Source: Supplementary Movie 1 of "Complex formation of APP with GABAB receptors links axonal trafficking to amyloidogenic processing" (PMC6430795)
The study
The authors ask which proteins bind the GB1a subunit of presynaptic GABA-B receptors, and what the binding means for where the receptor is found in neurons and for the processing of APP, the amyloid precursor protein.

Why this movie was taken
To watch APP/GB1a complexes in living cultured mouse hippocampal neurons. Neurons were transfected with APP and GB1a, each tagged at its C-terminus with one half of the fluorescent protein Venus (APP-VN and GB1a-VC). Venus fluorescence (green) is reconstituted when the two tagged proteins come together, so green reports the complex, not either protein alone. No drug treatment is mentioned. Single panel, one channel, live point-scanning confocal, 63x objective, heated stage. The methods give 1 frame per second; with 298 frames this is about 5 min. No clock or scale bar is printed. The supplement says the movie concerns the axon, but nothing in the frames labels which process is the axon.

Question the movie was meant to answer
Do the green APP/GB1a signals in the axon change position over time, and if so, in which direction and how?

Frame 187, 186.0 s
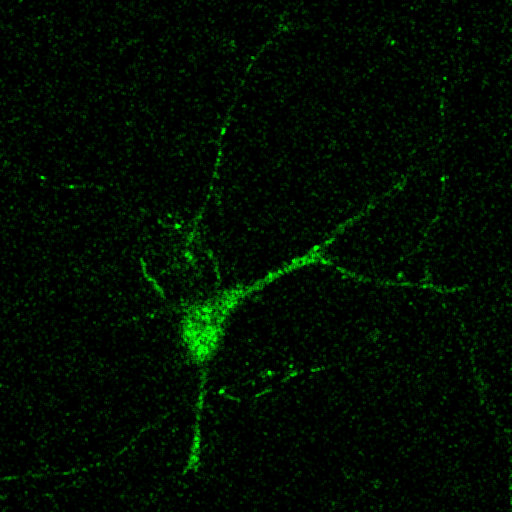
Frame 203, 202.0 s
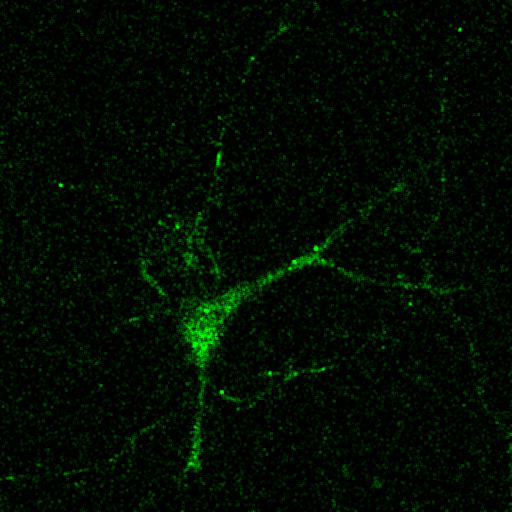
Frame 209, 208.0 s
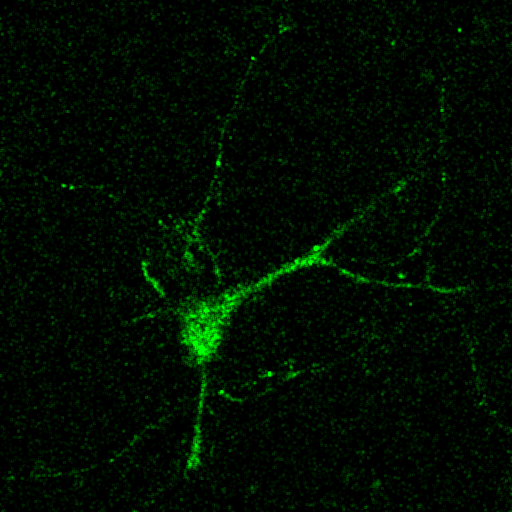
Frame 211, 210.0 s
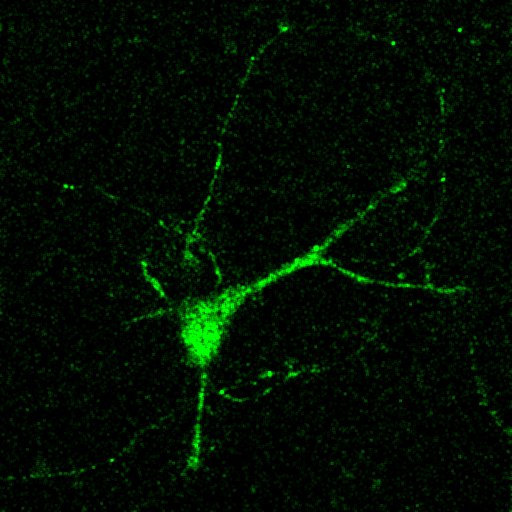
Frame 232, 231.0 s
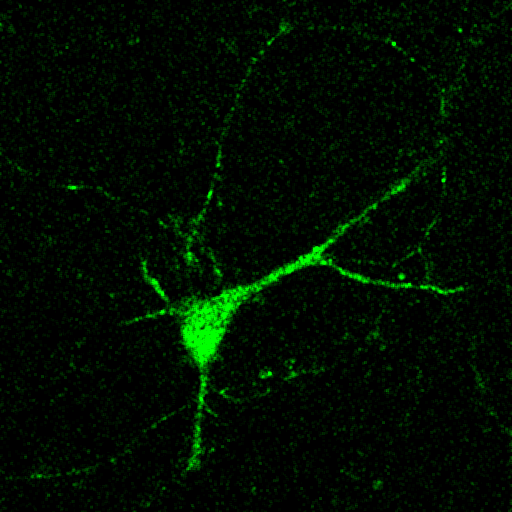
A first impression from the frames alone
A punctum that had been still for minutes leaves its site after a moving carrier reaches it. Seen: the inner punctum holds its place from about 42 s to about 220 s. The inward carrier closes on it at about 195-231 s and the two become one elongated signal. From about 237 s a bright compact punctum moves on toward the cluster in small steps, and nothing comparable stays at the old site. Inference: the carrier may have fused with, or hitched to, a parked endosome and brought motors to it. That would be pick-up from a fixed site, the opposite of the deliveries suggested elsewhere. Alternatives are that the carrier passed and the old punctum lost focus, or that the old punctum restarted by chance. The slow creep afterward would suit a heavier or more tethered joint cargo.

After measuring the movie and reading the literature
Parked cargo leaves paired with an arriving cargo
In one thin nerve-cell process, a fluorescent cargo spot that had sat still for almost four minutes moved off about 20 seconds after a moving spot stopped just behind it, and the two went on as a close pair that twice showed again as two spots; this happened at 1 of 8 such meetings in the movie, so whether the meeting caused it is untested.

What could not be tested comes first: one colour, one movie and one event cannot show that contact caused the departure, and the only count available argues against a rule. Of 8 carrier contacts scored, 1 gave full departure, 5 left the fixed site in place, 1 brightened a weak site and 1 halved a site. One more spot left with no arrival seen.

The reader's observation itself holds. On a thin neurite from the left edge, an APP/GB1a punctum keeps its place (x 70.2, SD 0.3 px, frames 40-199). A carrier enters near frame 120, covers 60 px at about 0.8 px/s with pauses, slows, and waits about 5 px behind the parked spot at frames 212-230. At frames 231-233 both leave. The old site falls from 67-93 to 11-14 units while the neurite stays as bright; a faint residue remains.

The pixels add that the moving signal is a pair. At frames 251-266 and about 291-298 it shows two lobes 4-5 px apart, similar in brightness to the two spots before departure. The same test split the lone carrier in 0/20 cases, the lone parked spot in 2/21 and the pair in 14/32. A fast bright carrier elsewhere gave 6/24 under a looser rule, so the test is not perfectly specific. Lead and trail steps correlate only weakly (r=0.54, p=0.05, 9 steps). Joint intensity is about that of two spots, as a lower bound because of clipping. Fusion is therefore disfavoured. The pair's first 20 s match the lone carrier's mean speed, so a heavy, creeping joint cargo is not supported.

Why they left together is inference. Linkage to the carrier is my leading reading (about 45%); release of a queue at a shared obstacle is the serious rival (about 30%), since the carrier stopped short of the spot and both slowed again together near a bend. Polarity of this neurite is unknown.

The paper does not report it. Fig 5f appears to be the loop neurite of this movie, where fixed puncta stay after a carrier crosses; Supplementary Figs 10 and 11, the text and the review file do not discuss contacts. Static and mobile GB1a that merges and splits with axonal ER is known (PMC3428321), as is motor gain by organelle fusion (PMC5235353) and hitchhiking (PMC6890474). What is left is one example of paired, unfused departure: a new case of a known kind.

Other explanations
1. Shared roadblock or queue released (about 30%). For: the carrier stops short of the spot and both slow again together near a bend. Against: over 200 s parked, then within about 5 px throughout. Not excluded; no later particle reached the site to test it.
2. Fusion, or one tubular body that later stretches or divides (about 10%). For: looks like one spot at frames 236-249 and 268-288. Against: lobes return at the original spacing.
3. Chance restart (about 10%). For: s=184 on another neurite left without a visible arrival. Against: same onset, direction and pace for 65 s.
4. Carrier passed while the parked spot defocused or bleached (about 3%). Against: two lobes, about double intensity, neurite in good focus, site empty.
5. Artefact: drift, repeats, motion blur (about 2%). Blur at 0.2-0.8 px/frame cannot give a 4-5 px gap.

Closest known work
PMC3428321 (opened), nearest by cargo: GB1a-EGFP in hippocampal axons is mostly static (19% mobile), and puncta can separate from an ER compartment and fuse again. Same: receptor, cell, static and mobile pools, merging and splitting. Differs: ER compartments; no departure of a parked punctum after a carrier's arrival in the passages read.
PMC5235353 (opened), nearest by mechanism: states, citing Cheng 2015, that axonal autophagosomes gain retrograde motility by recruiting dynein-Snapin from late endosomes on fusion. Differs: fusion, other organelles.
PMC6890474 (opened): RNA granules hitchhike on lysosomes through ANXA11; tethered without fusion, but a membraneless passenger.
PMC4705540 (opened): stationary and moving axonal mitochondria fuse and divide.
PMC6884526 (opened): TrkB amphisomes stop at boutons; no contact trigger in the passages read.
PMC7331280, PMC5132087 (opened): co-migrating or independent cargoes; no contact-linked departure in the passages read.
Left as new: one APP/GB1a example of joint departure as a resolvable pair. Ten searches found no such report for APP or GABA-B carriers.

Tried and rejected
Rejected: defocus or bleaching of the parked spot, drift, repeated frames. Disfavoured: complete fusion. Came out against the reader: heavier-cargo slowness. My first contact count (about 5 without pick-up) used a baseline disturbed by neighbouring spots; refitting with a local slope gave 8 contacts and showed that the first pass at s=382 was not a contact with a clear parked spot. Automatic route tracing failed and was replaced. The first lone-carrier control lost its target after about frame 154 and was redone.

